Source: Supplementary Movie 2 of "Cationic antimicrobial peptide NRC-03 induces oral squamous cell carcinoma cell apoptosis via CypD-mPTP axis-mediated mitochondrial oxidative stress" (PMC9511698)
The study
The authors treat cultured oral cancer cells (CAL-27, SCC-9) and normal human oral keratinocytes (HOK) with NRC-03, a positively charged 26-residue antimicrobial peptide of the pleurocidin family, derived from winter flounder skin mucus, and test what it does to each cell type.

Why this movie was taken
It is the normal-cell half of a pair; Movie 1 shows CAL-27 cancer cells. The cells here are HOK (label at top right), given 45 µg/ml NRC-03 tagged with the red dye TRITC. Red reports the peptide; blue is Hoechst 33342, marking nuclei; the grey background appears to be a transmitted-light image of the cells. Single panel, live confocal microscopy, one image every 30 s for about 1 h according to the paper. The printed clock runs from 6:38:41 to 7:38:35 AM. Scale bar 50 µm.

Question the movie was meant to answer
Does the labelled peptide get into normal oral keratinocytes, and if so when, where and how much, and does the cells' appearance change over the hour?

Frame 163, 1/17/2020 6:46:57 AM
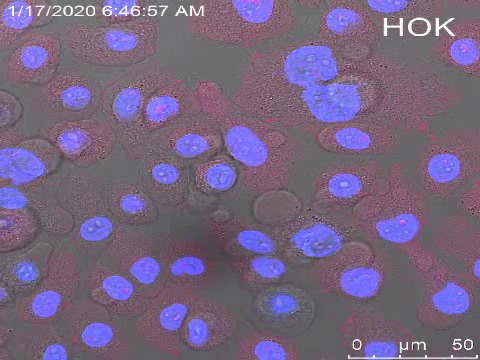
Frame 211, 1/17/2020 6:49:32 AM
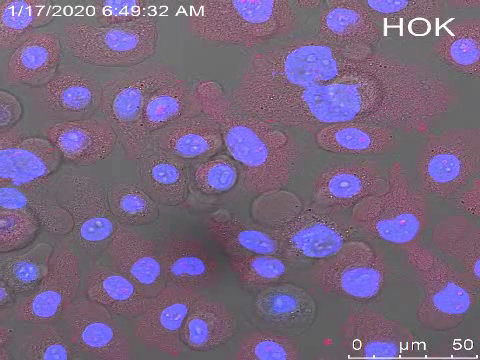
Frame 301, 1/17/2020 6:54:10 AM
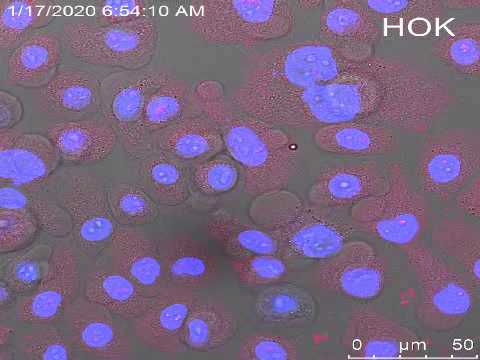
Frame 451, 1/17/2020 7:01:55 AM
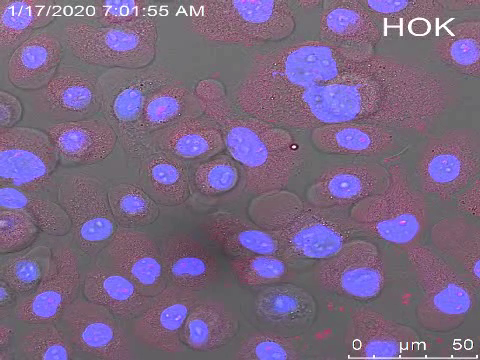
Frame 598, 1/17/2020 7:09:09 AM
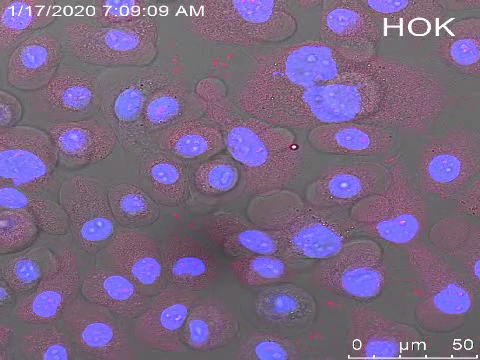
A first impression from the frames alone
The cells become almost motionless apart from slow swelling. Seen: from about eight minutes to the end, nuclei keep nearly the same positions. The granules around the formerly indented nucleus keep much of their arrangement, and no protruding or ruffling edge, migration or division is evident in the sampled frames. The only obvious motion is slow ballooning and drifting extracellular material. Established: living, spread keratinocytes usually ruffle, crawl and move organelles over an hour. Inference: together with blebs that do not cycle, this fits a fast loss of ATP or cortical activity, an oncosis-like arrest, so attached cells with intact nuclei may already be dead or dying. Cold stage, light toxicity or a naturally quiet culture are alternatives. The notes discuss attachment and nuclear shape but not this stillness.

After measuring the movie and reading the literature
Peptide-treated normal mouth cells swell but barely move
After the first minutes all 30 tracked nuclei of the peptide-treated normal mouth cells stay almost in place while some cell edges balloon outward, but the cancer cells in the paired movie are just as still and stillness does not track peptide uptake, so it cannot show that the peptide stopped or killed the cells.

The tests that would decide the meaning are missing: there is no untreated HOK movie, no energy readout in HOK, no impermeant dye and no raw file. The one internal test available, whether motion falls with peptide, came out against the proposed arrest.

What is seen holds. From about 8.5 min to the end, 30 of 30 tracked nuclei stay within 2 px of their place. Granule patterns survive 16 minutes in 89% of 259 windows, with a median match of 0.68 against 0.24 for unrelated patches; synthetic warps put this below about a micrometre. Motion falls from early to late: 15 of 30 nuclei moved more than 1 px in images 1-16 and 0 of 30 in an equally long later interval. The settling is gradual, not a switch at eight minutes. Margins are weaker evidence. Of five traced fronts, three move outward without meaningful retreat; one trace failed; one line moved inward at first and may belong to the printed label. About half the pixels are copied between images, so ruffling or vesicle jitter could have been erased.

The cause is untested. Late nuclear displacement is unrelated to local peptide in HOK (rho -0.05, p=0.79) or CAL-27 (rho -0.18, p=0.31). Granule windows before and after uptake are equally stable early, and low-peptide windows are later the stiller ones, though they are few, may be damaged, and share the bath; one cruder CAL-27 comparison pointed the other way. The cancer-cell movie is equally still, 34 of 34 nuclei. Against my reading, the early-to-late drop is what an arrest would give; a swelling, focus and dye-onset transient would give it too.

The paper's assays argue against wholesale HOK death: roughly 77% viable at 4 h (read from bars), about 6% PI-positive, 2.37% TUNEL-positive. Temporary injury is not excluded. The passages I read do not discuss HOK movement, and Fig. 4a shows persistent HOK balloons unmarked.

The nearest opened paper, PMC3262215, already shows NRC-03 harming normal mammary epithelial cells. What is left is a live description in one dish of oral keratinocytes.

Judgement: stillness real over minutes but non-diagnostic. About 50% little-moving, sparsely sampled and compressed cells with swelling on top; 33% energy or cortical failure; 17% light or stage stress. Untreated HOK on the same stage, raw data, an impermeant dye and washout would settle it.

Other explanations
1. Energy failure or cortical collapse with swelling, an oncosis-like arrest (about 33%). For: early-to-late fall in nuclear motion (15 of 30 to 0 of 30); 3 of 5 traced fronts one-way; HOK uptake half-maximum at images 3-11; ATP loss reported, but in CAL-27 at 4 h. Against: no relation to local peptide in either movie; Fig. 1 viability, PI and TUNEL contradict wholesale HOK death. Sublethal, reversible arrest is not excluded.
2. Phototoxicity from repeated Hoechst excitation, or a cold or CO2-free stage, as main cause (about 17%, inferred). For: both dishes, high and low peptide alike, gradual onset; no live-imaging stage temperature in the passages read. Against: no direct evidence; would not alone explain fast swelling.
3. Pure codec artefact: rejected as sole cause; patterns persist across refreshes and drifting red particles are still recorded. It can erase small fast motion.
4. Drift or refocus: drift after image 16 is about 1 px and was subtracted; focus and contrast changes could inflate the early motion.

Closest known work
NEAREST, opened: PMC3262215. Same peptide NRC-03: membrane damage and lysis of breast cancer cells, PI uptake by 10 min, and 46% cytotoxicity in normal mammary epithelial cells at 50 uM in 24 h, fibroblasts spared. Differs: fixed SEM and endpoint assays, no live motion, no oral keratinocytes. Left as new: only live, minute-by-minute ballooning and minute-scale stillness in one dish of HOK.
PMC9511698 (source, opened): same movie; uptake and selectivity, not motion.
PMC4109319 (opened): QC2 oncosis in liver cancer cells, blebs then swelling by time-lapse, pseudopodia lost at 1 h, PI/LDH measured. Different agent, and death was tested.
PMC7514293 (opened): ATP depletion lowers vesicle motion in T cells, DIC at 0.3 s with before/after control. The control this movie lacks.
PMC9047449 (opened): phase imaging of necrosis and apoptosis; method neighbour.
PMC8293990 (search result only, not opened): swelling and blebbing in pyroptotic astrocytes.

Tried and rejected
Successive-image differences and 31-s correlations: dominated by codec skipping. First red-negative/positive comparison: in HOK 11-48 low-red windows, fixed thresholds; results mixed (CAL-27 images 31-62: low-red 0.66, n=16, versus red 0.71, n=120, the opposite of the later-used result), replaced by onset-based comparison. CAL-27 per-cell onset: red jumps field-wide at image 16, so its timing is unusable. Claim that no front retracts: withdrawn, because automatic tracing supports 3 of 5, with one tracer failure and one inward line of uncertain identity. Step-like arrest at 8 min: not found. Balloons were not counted over the whole field, and division was not scored.

